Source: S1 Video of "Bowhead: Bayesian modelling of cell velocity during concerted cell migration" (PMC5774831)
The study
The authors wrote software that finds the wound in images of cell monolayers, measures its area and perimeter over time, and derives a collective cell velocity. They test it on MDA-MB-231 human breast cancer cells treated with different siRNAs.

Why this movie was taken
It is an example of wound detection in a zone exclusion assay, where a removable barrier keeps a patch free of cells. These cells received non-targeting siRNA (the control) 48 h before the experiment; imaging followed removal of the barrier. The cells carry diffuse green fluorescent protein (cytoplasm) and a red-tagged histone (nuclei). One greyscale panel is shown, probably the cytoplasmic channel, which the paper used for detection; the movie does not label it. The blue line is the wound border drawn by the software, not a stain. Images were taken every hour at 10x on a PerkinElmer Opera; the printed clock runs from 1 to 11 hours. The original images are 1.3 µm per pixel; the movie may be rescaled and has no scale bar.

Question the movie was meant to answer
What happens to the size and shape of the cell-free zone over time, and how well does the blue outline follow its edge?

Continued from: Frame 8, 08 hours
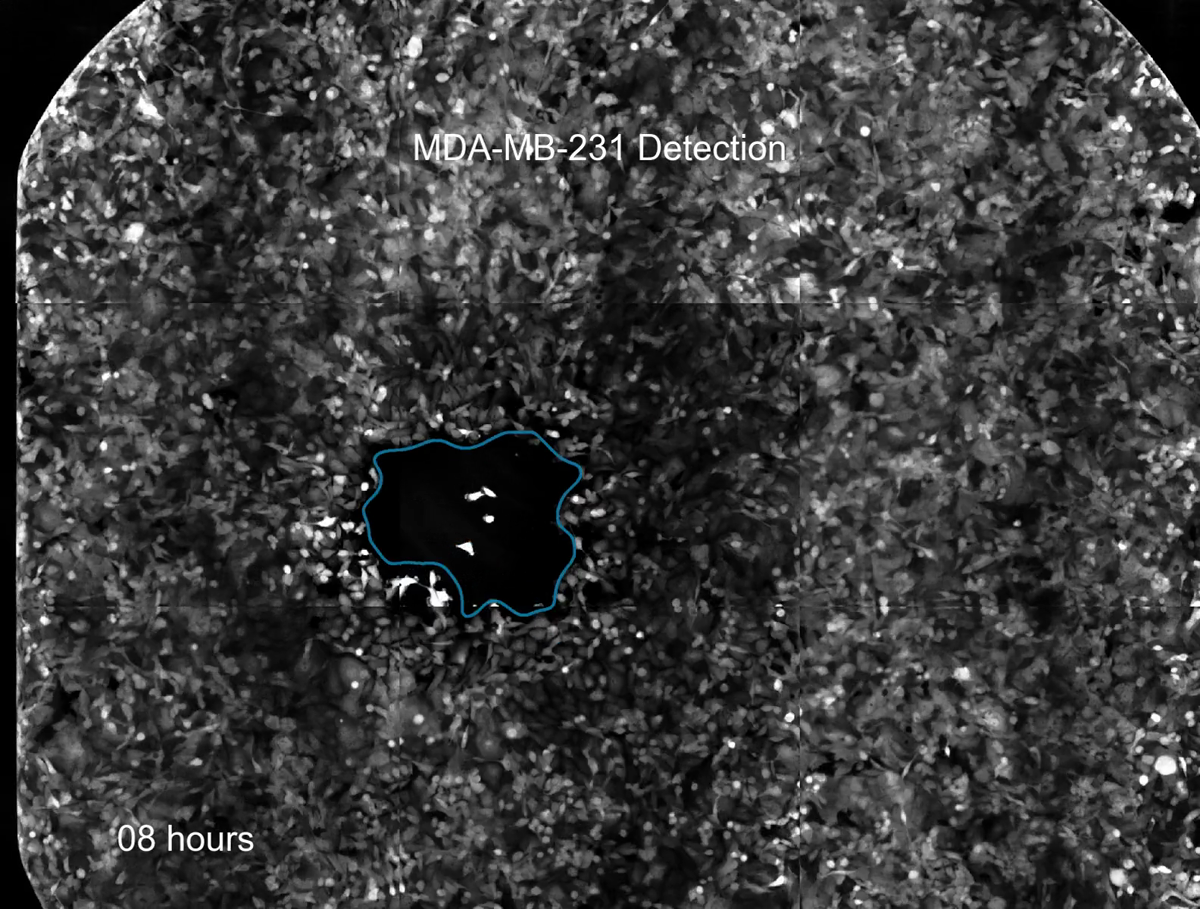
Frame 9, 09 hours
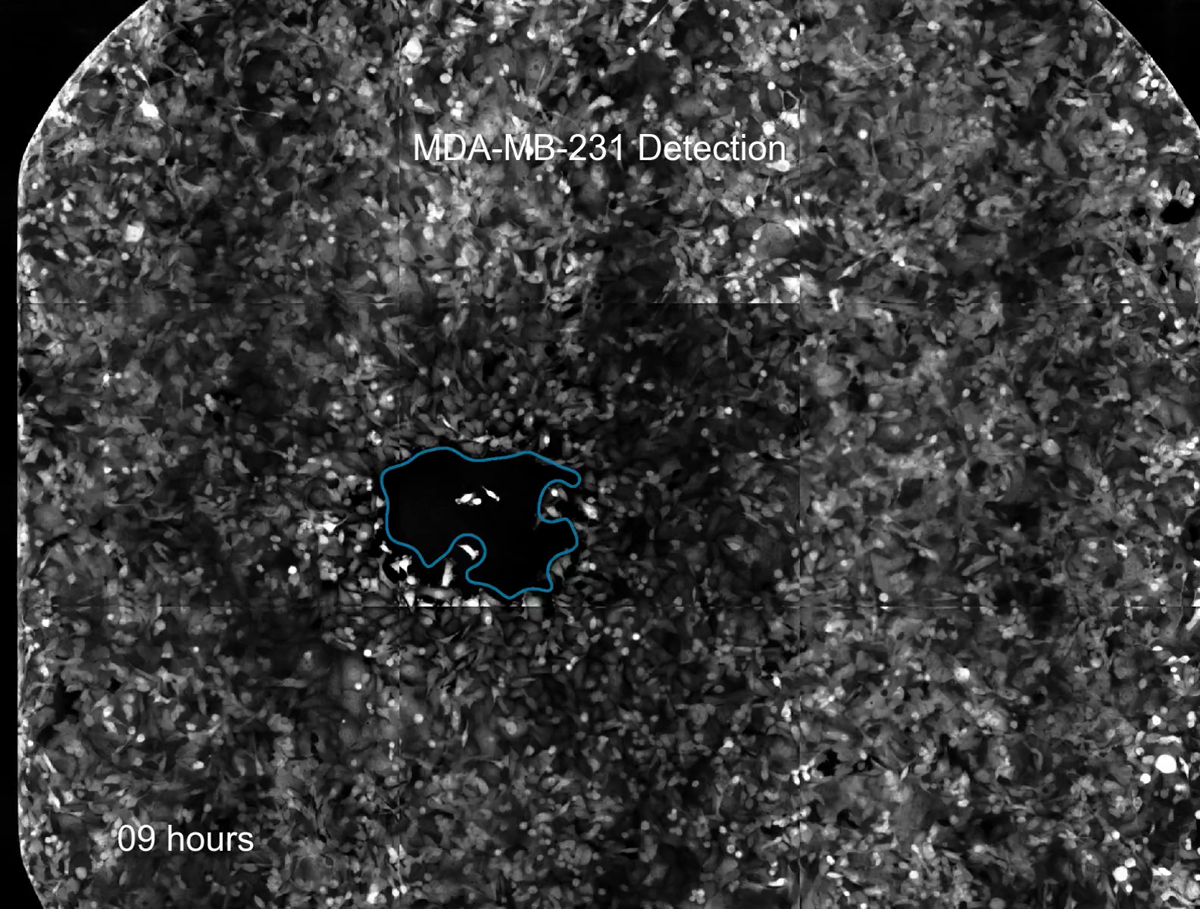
The border cells are still invading from all sides, and the outlined zone loses about a third of its area by eye. Part of this is the geometric effect noted last hour and part is detection. The lower central cell changes from triangular to elongated but barely moves. The outline now loops around it, joining it to the rim and excluding cell-free space.

The rim advances as individuals. On the right, bright cells push inward with dark gaps around them, and one extends a thin process past the outline, probably an actin-rich protrusion probing for adhesion. At the lower left, the branched cells have separated, as weak junctions would allow. Along the bottom, last hour's fragments on the seam are now full cell bodies, supporting the clipped-cell reading.

In the centre, the two touching cells have parted, and the round body probably now abuts one of them: living cells shifting locally, not a directed front.

The more indented outline lengthens perimeter relative to area, so the derived velocity needs caution here.

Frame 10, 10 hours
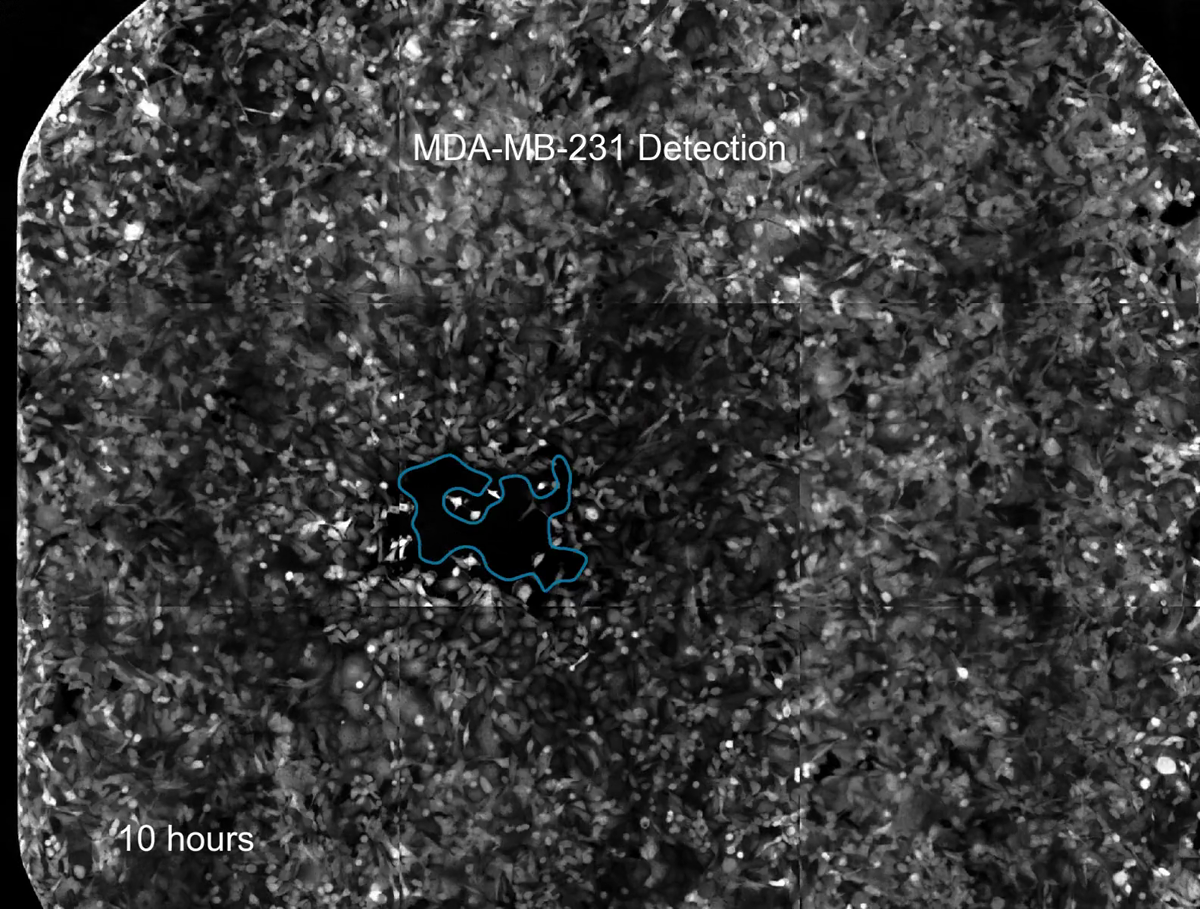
The border cells keep crawling in, and by eye the outlined zone loses just under a third of its area. The left and top rims clearly advance. On the right, a bright cell moves farther in, and just below it a dim cell now reaches into the gap with long, thin, forked processes. These are probably actin-rich protrusions seeking adhesion, probably a continuation of last hour's thin process. Such a scout ahead of its neighbours again suits weak junctions.

In the centre, the round body has parted from its neighbour, and both look more angular, probably from spreading on the substrate. The three cells still stay near their places. Below them, the lower cell has become branched while the bottom rim closes up to it.

The outline now loops in from the top around the central cells, excluding cell-free space, so a fair part of this closure is a detection jump. It also counts the forked cell and dim lower-right cells as empty. At the left seam, cells appear clipped or doubled, making the rim there less certain.

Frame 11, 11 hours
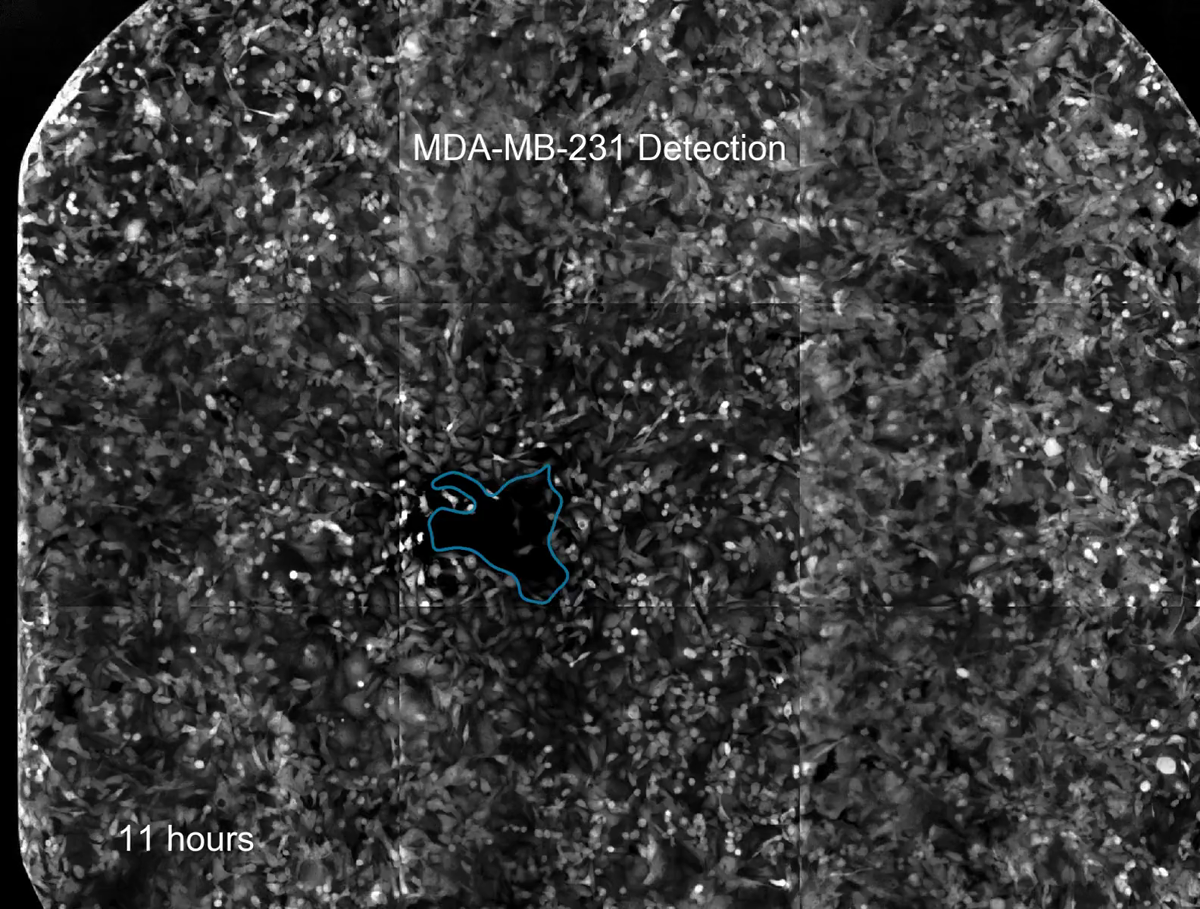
The border cells are still crawling inward and have not closed the gap. The outlined zone loses only about a fifth of its area, leaving about a tenth of the area at 1 hour, but the dark, cell-free space shrinks by more than a quarter. The top and left rims advance most clearly: a left rim cell comes up beside the central cells, which stay nearly in place, so the front is reaching them rather than the reverse. The lower branched cell now sits within the bottom rim, with a cell-free pocket behind it. As before, weakly joined cells, probably driven by Rac-dependent protrusion and integrin traction, close around holes.

On the right, several dim, thin cells lie inside the zone, but last hour's forked cell cannot be followed with confidence.

The outline now joins two of the central cells to the left rim instead of the top, while the third lies at the top border. It misses the dim cells and runs farther out at the bottom, near the tile seam, although no retreat is evident. This hour's smaller outlined loss therefore does not show slower migration; the outline gives back some of the space it wrongly excluded an hour ago.

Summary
MDA-MB-231 cells closed a barrier-made gap by invading it from the whole rim as loosely coupled individuals. In other work, these cells lack classical cadherins and enter scratches as single cells, and adding E-cadherin makes them move more like a sheet (PMC2656544). Such crawling is generally attributed to Rac- and Arp2/3-driven protrusion, integrin traction and myosin contraction; the movie shows none of these molecules. At 1 hour many border cells lay stretched along a smooth, nearly round rim. From 2 to 3 hours this band broke into separate cells, some pointing inward, while the zone already lost about a tenth of its area each hour. By 4 hours the alignment along the rim had nearly gone, and the rim advanced at uneven speeds. At 4 hours cells bridged around a pocket on the lower left, and by 6 hours followers occupied much of it. By 9 hours bright cells on the right led with dark gaps around them. Cells stranded in the centre attached and changed shape, but mostly stayed in place until the front approached. At 11 hours a small, lobed gap remained, about a tenth of its starting area.

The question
The outlined zone shrinks to 69% of its 1-hour area by 4 hours, 49% by 6, 19% by 9 and 11% by 11. The absolute loss is fairly steady, about 9 to 12% of the starting area each hour until 9 hours, so the rising hourly percentages are largely geometric. The zone changes from nearly round (1 hour) to scalloped (4 hours) to deeply lobed (9 to 11 hours, most at 10), so perimeter falls less than area and even rises from 8 to 10 hours. The movie answers the size and shape question clearly. On outline quality it answers partly: tracking is good through about 6 hours, though often slightly inside the rim. Later it joins central cells to the rim (9 to 11 hours), drops pockets (4 and 11) and counts dim cells as empty (10 and 11). Closure is real, but hourly velocities carry detection jumps: the outline overstates the loss of dark space at 4, 9 and 10 hours and understates it at 5 and 11.

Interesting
1. The central cells hardly travel, although they become branched or elongated (3 to 11 hours), while rim cells advance. In the same paper's scratch movie, two rounded bodies left in the wound also spread and stay near their places until the front arrives. Crowding or contact with neighbours may give rim cells their direction. I am fairly sure of the contrast, but not the cause, since few cells are involved and they may have been damaged. Tracking nuclei of sparsely seeded and rim cells in the same well would test it.

2. Two central bodies become four by 8 hours: the lower one turns two-lobed and parts between 5 and 7 hours, and the upper one becomes two touching cells by 8. This could be division or separation of cells that were already touching; confidence is low. The histone channel at intervals of a few minutes would show whether chromosomes condense and separate.

3. Early closure is somewhat slower, not stalled. Averaged round the rim, the front moves at roughly two-thirds of its later pace while cells lying along the rim turn inward (1 to 4 hours). Repolarisation may limit the start, but I am only weakly sure: recovery from barrier removal or easier crawling as the rim loosens could do the same, and the scratch movie's dark gap loses area fastest in its first hours. Imaging a Rac activity sensor and Golgi position from removal onward, with and without Rac inhibition, could separate these.

